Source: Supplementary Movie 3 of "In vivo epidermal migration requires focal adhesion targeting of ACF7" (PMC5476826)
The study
The authors work with mouse skin keratinocytes, in culture and grafted onto mice, to ask how ACF7, a large protein that can bind both microtubules and F-actin, is regulated, and what part it plays in focal adhesion behaviour and cell migration.

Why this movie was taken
It is one of a pair comparing ACF7 knockout keratinocytes that stably re-express either full-length ACF7 or a version with a single point mutation (Y259F). This file is the full-length ACF7 cell, going by the caption and file order; no label in the frames names the genotype. Green is GFP-EB1, which marks microtubule plus ends; blue is CFP-LifeAct, which marks F-actin; red is tagRFP-Zyxin (called DsRed-Zyxin in the main text), which marks focal adhesions. Live multi-channel spinning-disc confocal imaging, single merged panel, 30 frames, one every 1.5 s; the printed clock runs from 00:00 to 00:43 s. No scale bar is shown.

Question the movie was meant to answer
How do microtubule plus ends move in relation to actin filaments and focal adhesions in a knockout cell given back full-length ACF7?

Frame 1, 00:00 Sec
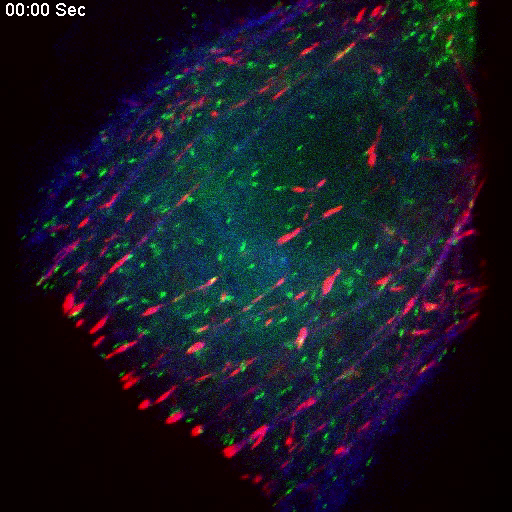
This keratinocyte joins three systems that together control how it grips and moves. Actin bundles carry contractile force, focal adhesions couple that force to the substrate, and microtubules grow among them. GFP-EB1 binds only growing plus ends, so each short comet is one polymerising microtubule; zyxin marks mature adhesions under tension. ACF7, not labelled here, can bind both filament types. Earlier work indicates that it guides microtubules along actin toward adhesions, where their arrival favours disassembly, letting a cell release and move. The movie asks whether plus ends follow that route when full-length ACF7 is restored.

At the start the cell is well spread and firmly anchored. Elongated zyxin plaques line one margin with their long axes pointing inward, parallel to the actin bundles, as expected of adhesions shaped by stress-fibre pull; others sit beneath the cell body. Microtubules are growing throughout, with comets scattered from the interior to the edges. The comet-poor, dim central area is probably the nucleus. Many peripheral comets lie parallel to neighbouring fibres, and a few overlap plaques, including the inner end of one long adhesion. A still frame cannot separate guided arrival from chance overlap in so crowded a cell; that needs comet tracks.

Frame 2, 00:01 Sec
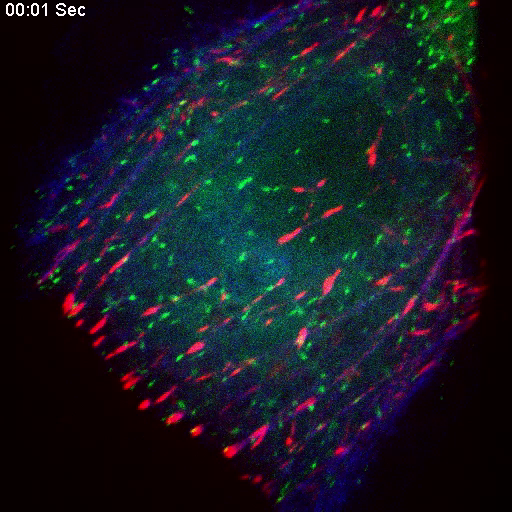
Microtubule growth is the fast process here, and across the cell it already has a direction. Within one 1.5 s step nearly every EB1 comet has shifted or been replaced, while zyxin plaques and actin bundles hold their places. Comparing all comets in the two frames, displacements of one to two comet lengths along the fibres toward the free margin are clearly more common than chance pairing gives, and inward ones are not. Most plus ends are therefore probably growing outward over a fixed scaffold of adhesions and fibres.

The EB1 overlap at the inner end of the long adhesion has gone, so that tip probably grew past, stopped growing (EB1 leaves a paused or shrinking end) or left the focal plane. The zyxin there remains, as expected in so short a time. At the free margin, EB1 now overlaps the outer end of a large adhesion that had comets just inside it, a possible arrival along its axis. With comets this crowded, two frames show the shared direction but cannot firmly pair each old tip with a new one, so what guides them remains unproven.

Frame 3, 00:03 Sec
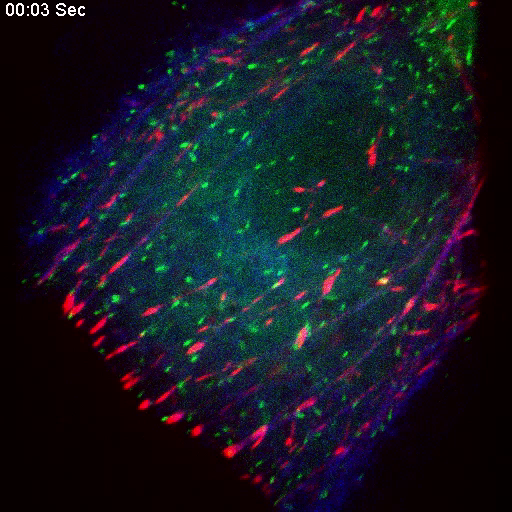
Plus ends keep sampling the adhesions, each for only a moment, while the comets as a group go on shifting toward the free margin. The EB1 overlaps seen 1.5 s ago at the outer ends of two free-margin plaques have faded, while EB1 now sits at the outer tip of a neighbouring plaque and over a plaque in the cell body that had none. This suggests that individual microtubules reach a plaque, then stop growing or pass on, and others take their turn elsewhere.

On a thin zyxin-marked line in the cell body, a comet now overlaps the plaque at the line's inner end, slightly inward of where EB1 lay before. If this were one tip, it would be growing inward, but the shift is less than one comet length, about half the step that best fits the comets as a group. A slow tip or a second microtubule arriving on the same line is at least as likely. ACF7 crosslinking could hold a tip to such a track, but ACF7 is not imaged, and parallel packing of fibres and microtubules could look the same. The contacted plaques keep their shape and zyxin, so no disassembly is visible yet.

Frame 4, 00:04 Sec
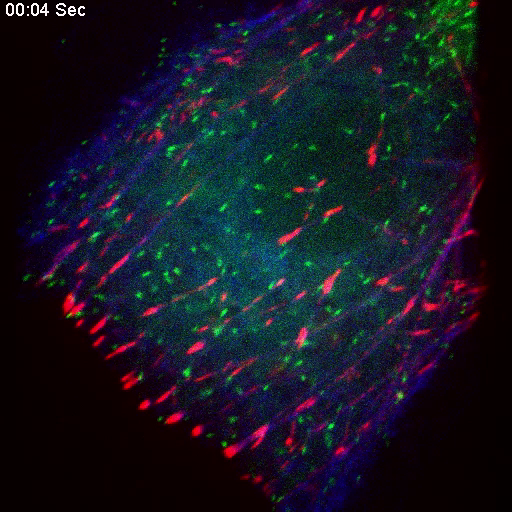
Microtubule tips are leaving the plaques they touched as quickly as they reached them, and the adhesions stay put. The cell-body plaque that was heavily overlapped 1.5 s ago now shows little but zyxin, so its EB1 visit lasted about one frame. A bright comet now lies just beyond that plaque's outer end, roughly one usual step away, so the tip may have grown across the adhesion and on toward the free margin, though other comets nearby could have supplied it.

The candidate inward-growing tip now looks doubtful: the brighter EB1 there sits just beyond the plaque's outer end, with only a weak signal left on the plaque. A growing plus end does not reverse with its comet intact, and this outward shift is again less than a comet length, so different microtubules taking turns on the same fibre explain both frames best.

At the free margin, EB1 now lies beside the inner end of one plaque and the outer end of another, as the earlier contacts fade. Contact is thus frequent and brief, with no zyxin loss at visited plaques; ACF7-dependent guidance would need longer tracks.

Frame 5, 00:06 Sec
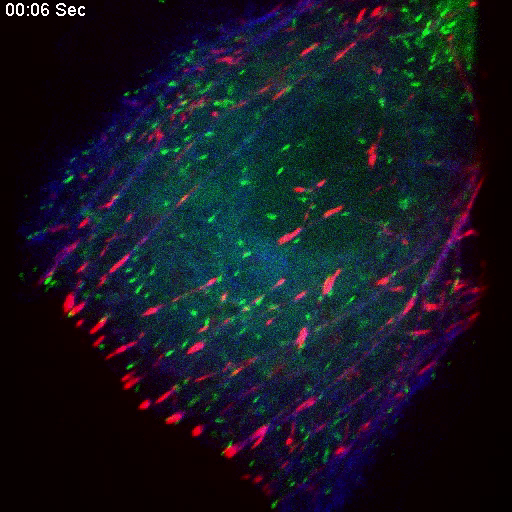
Microtubules continue to visit the same fixed adhesions in turn, and one site is now contacted again. EB1 abuts the inner end of the long adhesion in the cell body, where it overlapped at the start and then left; a comet sat just inside that end 1.5 s ago, so a short outward step would explain the arrival. Two contacts within 6 s fit a track leading there, but dense microtubules could also give them by chance.

The small plaque with EB1 at its outer end is clear again, and EB1 now lies on a thin zyxin-marked segment farther out on roughly the same line. This favours outward growth over the inward reading, though the gap is about two comet lengths, long for one step, so it may be a different microtubule.

At the free margin, several plaques gain EB1 overlap at their ends. Contacted plaques keep their zyxin and shape, so visits still show no disassembly.

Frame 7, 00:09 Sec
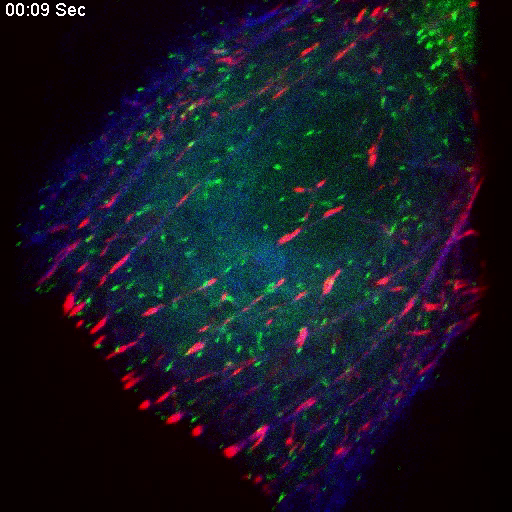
Some microtubules now look as if they are growing along adhesion axes rather than meeting plaques at random. On the cell-interior side of the long cell-body adhesion, one comet can be placed at three successive positions, stepping about one and a half comet lengths each time toward the adhesion's inner end and curving into line with its axis. These even steps match the outward shift shared by most comets in the cell, which strengthens the pairing. The tip has not arrived, but another EB1 patch already overlaps the plaque there. The recurrence suggests a shared track, perhaps the actin bundle anchored there.

At a broader plaque nearer the free margin, EB1 lies over the zyxin and then at its outer end 1.5 s later, consistent with outward growth along it. This visit spans two frames, so contacts are not always as brief as earlier notes implied. Elsewhere, EB1 flashes over a plaque beside the presumed nucleus and is gone.

ACF7 linking tips to actin would fit, but so would parallel packing alone. Visited plaques keep their zyxin and shape, so contact still shows no disassembly.

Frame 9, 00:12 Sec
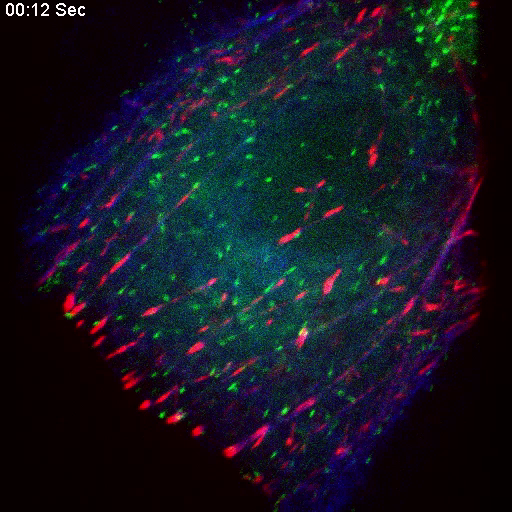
Microtubules now give the clearest signs so far of delivery to adhesions along actin-aligned routes. At the broader cell-body plaque visited 3 s ago, that EB1 signal has left the outer end, and a second comet can be followed in short steps along a faint fibre onto the inner end. Two visits in succession fit repeated use of one path. The candidate tip heading for the long cell-body adhesion also reached its inner end midway, but EB1 there is now gone, so growth probably paused or the tip left focus.

On a thinner plaque, EB1 persists at the inner end for two frames, shifting slightly outward, as if growth slowed on contact. Yet beside another plaque, evenly spaced comet positions suggest inward growth, though an outward procession could look similar. Fibre alignment therefore need not dictate direction.

ACF7 could hold such tips to actin, but parallel packing remains possible. Contacted plaques retain their zyxin, so disassembly is still not visible.

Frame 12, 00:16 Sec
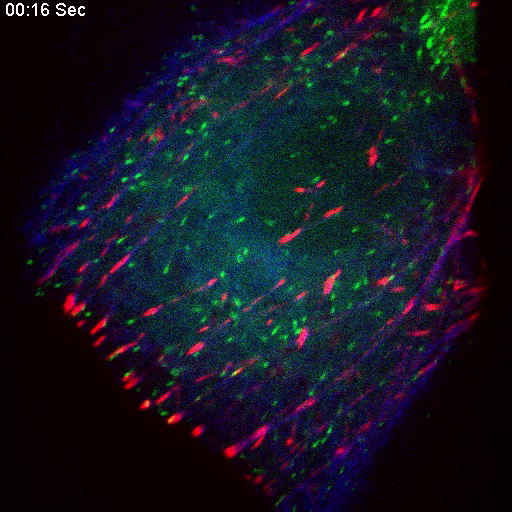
A microtubule now seems to follow a fibre from one adhesion to the next. Beneath the presumed nucleus, EB1 at the inner end of one plaque moves in two steps along the thin line joining it to a neighbour, away from the free margin, then disappears near the second plaque. This is among the cleaner tracks so far, because few other comets lie nearby, and it supports fibre-aligned growth that need not point outward.

At the free margin, one plaque carries EB1 throughout these 4.5 s, and the signal ends nearer its outer end. A tip slowing within the adhesion would fit, as would successive arrivals; neighbouring plaques also gain EB1. The broader cell-body plaque loses its EB1 within one frame, and comets later gather just inside it.

ACF7 could couple such tips to actin, but it remains unseen. Contacted plaques keep their zyxin and position; disassembly, if these visits promote it, would probably take longer than this.

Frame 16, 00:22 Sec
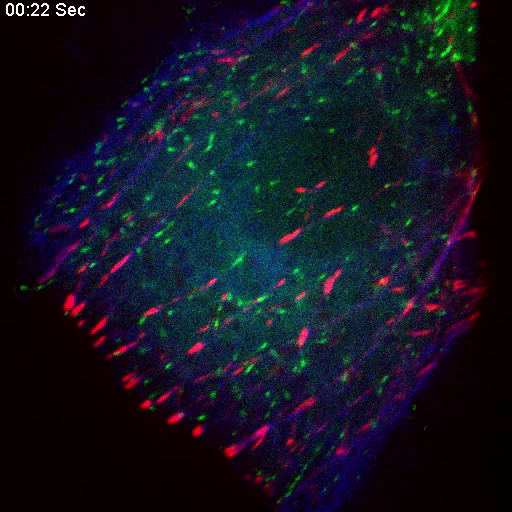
Microtubules beneath the presumed nucleus now grow inward along a fibre, while most others keep running outward. There, one tip passes along the flank of the second plaque and beyond its far end, away from the free margin, in two similar steps. It reached an adhesion and kept growing, so contact need not stop a microtubule. Across the rest of the cell, comet displacements still favour the free margin, so the track seems to set the path and microtubule polarity the direction. Nearby, along a zyxin-marked fibre in the cell body, EB1 first touches the inner plaque, then appears progressively farther out, and seems to stall mid-fibre in the last two frames, though nearby comets leave the pairing uncertain.

The broader cell-body plaque carries strong EB1 for two frames before it dims. At the free margin, the plaque occupied earlier is nearly clear, but a neighbour has EB1 on its outer half.

The scaffold is not wholly still. On the far side of the nucleus from the free margin, two short zyxin streaks are joining into one line as zyxin fills the gap between them, possibly a fibre coming under tension. Visited plaques keep their zyxin. ACF7 could hold tips laterally to actin, but this movie cannot test that alone.

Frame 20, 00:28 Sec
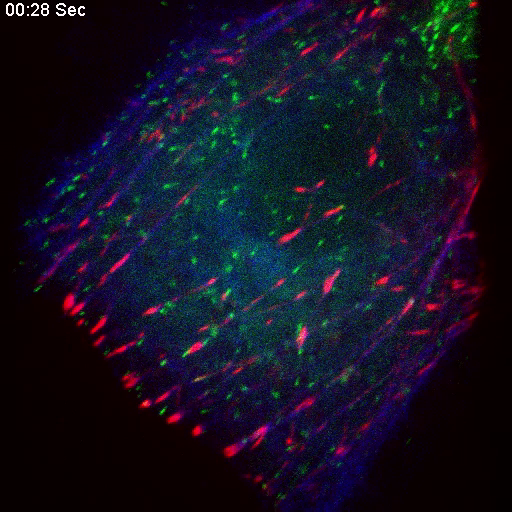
Growing microtubules revisit the same adhesions, and at some sites growth appears to end there. In the cell body, one EB1 comet lies just beyond a plaque's inner end, overlaps that end 1.5 s later after a step of usual length, and is gone by 28 s. This fits outward arrival followed by a pause or by catastrophe, the switch to shrinkage, though the tip could also have left focus. The comet that seemed to stall mid-fibre has also faded, as expected once growth stops.

Beneath the presumed nucleus, a comet can be placed at three evenly spaced positions over the last three frames, reaching the second plaque's far end at 28 s. A procession of outward-growing tips could in principle look similar, but none of the earlier comets reappears one step farther out, so a single tip growing inward explains them better. This is a second inward run past or onto the same plaque, and it suggests that microtubules of both polarities share this region.

The zyxin line on the far side of the nucleus is now nearly continuous and still brightening. Visited plaques keep their zyxin and place. Repeated use of a path would suit ACF7-mediated guidance, but also a pre-existing microtubule bundle.

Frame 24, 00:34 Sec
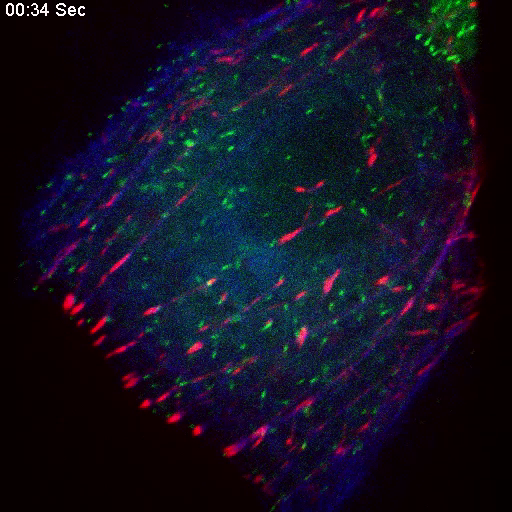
Microtubules keep reusing the routes that touch these adhesions, and most of the contacts are still brief. At the large plaque just outside the presumed nucleus, EB1 marks the inner end at 30 s, lies just beyond the outer end at 31 s, sits on the outer end at 33 s and is gone at 34 s. One tip creeping slowly outward does not fit, because EB1 is already past the outer end at 31 s and a growing tip would not step back. At least two microtubules probably visited in turn.

Beneath the presumed nucleus, the EB1 at the second plaque's far end gives way to comets about one step beyond it at 30 s. One of these continues the even inward spacing of the previous frames, which favours a single tip growing past the plaque. At the first plaque's outer end, comets alternate on and off the same axis, so direction there is unreadable. The inner plaque of the cell-body fibre regains EB1 at 34 s, another return visit.

Visited plaques keep their zyxin and shape. ACF7-held tracks would fit this recurrence, but so would bundled microtubules; adhesion turnover is evidently slower than these visits. The fibre beyond the nucleus has gained more zyxin, so the scaffold does change within seconds where no plaque is involved.

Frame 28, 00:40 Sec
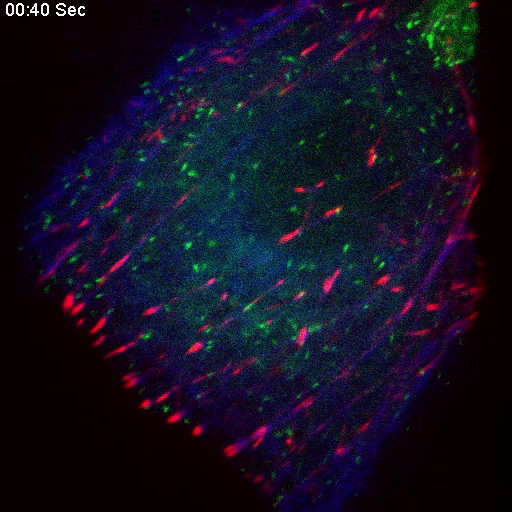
A microtubule now gives one of the better cases for growth along an adhesion-linked fibre toward the free margin. EB1 overlaps the inner plaque of a thin zyxin-marked fibre in the cell body at 36 s and then lies progressively farther out on the same line at 37, 39 and 40 s. Four positions in order, with a shorter middle step, suit one tip growing outward that slowed briefly, although nearby comets prevent certainty.

Beneath the presumed nucleus, EB1 just beyond the second plaque's far end shifts slightly onto it, vanishes at 39 s, and EB1 is back there at 40 s. The shift is less than a comet length, so it reads best as an outward arrival that slows or ends at the adhesion, followed by a second visitor. These are probably different microtubules from the inward runs seen earlier, so the same plaque seems to be reached from both sides. On another plaque, EB1 stays for the last two frames, perhaps a slowing tip.

ACF7 could keep tips on actin, but bundled microtubules remain an alternative. Visited plaques keep their zyxin, so no disassembly is visible.

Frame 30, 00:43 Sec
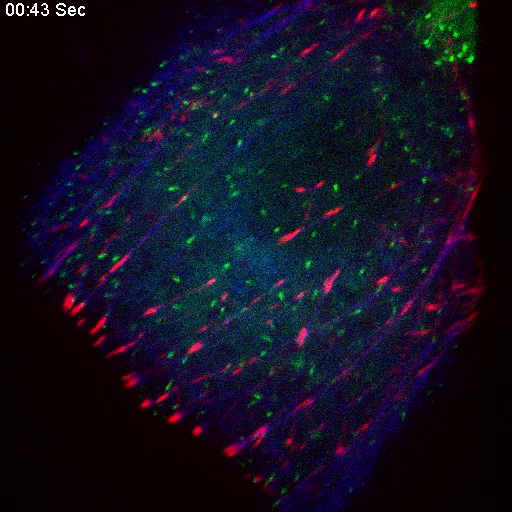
The outward-growing tip on the thin cell-body fibre can no longer be followed with confidence, just as EB1 appears at the far end of its track. At 42 s bright EB1 lies over the outer plaque of that line, about twice the usual step from the 40 s position, while only a faint signal lies one step out. Either the tip sped up and arrived, or it faded as growth stopped and another microtubule reached the outer plaque. At 43 s that plaque is clear, and weak EB1 is back mid-fibre, another visitor on the same line.

The long cell-body adhesion gains EB1 at 42 s from a comet beside its inner end and loses it one frame later. Beneath the presumed nucleus, EB1 has cleared from the second plaque's far end, as expected if growth stopped there.

Across 43 s, plus ends repeatedly reach adhesions, some along shared fibres, with most runs heading for the free margin, while the large visited plaques keep their zyxin. This fits ACF7-guided delivery, but it does not show it: crowded, aligned microtubules meet adhesions often by chance, and seeing disassembly would require minutes of recording.

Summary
In this keratinocyte, microtubules are the fast system, growing mainly toward the free margin over a slow scaffold of actin bundles and zyxin-rich adhesions. EB1 marks a plus end only while it polymerises, so each comet that disappears is a tip that paused, began shrinking or left focus. From 0 to 4 s, comets shift or are replaced every 1.5 s, and their shared displacement already points outward along the fibres; this bias lasts the whole movie. About 70% of contacts with plaques last one frame. From 6 to 16 s, some tips can be followed in even steps, including one reaching the long cell-body adhesion by 10 s and one reaching a broad plaque at 12 s. Between 12 and 30 s, several tips beneath the presumed nucleus grow the other way, past or onto the same adhesion. From 36 to 40 s, a probable single tip grows outward along a zyxin-marked fibre. The large visited plaques keep their place and, after allowing for bleaching, their zyxin. In other cells, forced microtubule targeting removes mature peripheral adhesions in about 10 min [PMC11217342], far longer than this record.

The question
The movie answers this partly. Plus ends move preferentially along the actin fibres and toward the free margin: in four-frame tracks, outward runs exceed chance about four times as much as inward ones do. The exception is beneath the nucleus, where inward and outward growth are about equally common. Delivery to adhesions is less clear. About 10% of comets lie on a plaque, against about 9% when the comets are displaced at random, so many contacts are probably chance, and none is followed by clear loss of a large plaque. The pattern fits ACF7 holding microtubules to actin, but ACF7 is not imaged, and parallel packing could look similar. The companion Y259F cell is a useful contrast: its comets move much less between frames, and they show no comparable preference for actin fibres or for one direction. Phosphorylation of this tyrosine is reported to open ACF7 for actin binding [PMC8012552], so loss of alignment would be expected. Yet this is one cell of each kind, with no scale bar and a differently shaped cell, so it supports the idea without testing it.

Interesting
The cell's margins differ. Large zyxin plaques line the free margin with little actin beyond them, whereas an adjoining margin has a broad actin band, smaller plaques and comets reaching its edge. This could separate a pulling edge from a more protrusive one. The difference is clear, its meaning uncertain; longer recordings of edge movement with traction maps would test it.

A fibre beyond the presumed nucleus, away from the free margin, remodels while the plaques stay still. Two short zyxin streaks join into one line between about 18 and 34 s, as zyxin in the gap rises about fourfold after bleaching correction, and the actin line it seems to join near the thick curved bundle slides sideways by about two comet lengths. Zyxin is known to gather on strained stress fibres within seconds [PMC3749209], so tension may be rising there. The zyxin gain is clear, its cause a guess; laser-cutting the fibre or inhibiting myosin would test it.

A faint zyxin streak nearby carries EB1 overlap at 0 s and looks much weaker by 43 s. Most of that fading is bleaching; the remaining loss is about a fifth, so turnover of this small adhesion is possible but not shown. At the edge beside the brighter EB1-expressing neighbour, an elongated zyxin plaque brightens several-fold, perhaps a growing adhesion, but it also moves in from the border of the imaged field. A wider field and a second adhesion marker would decide.

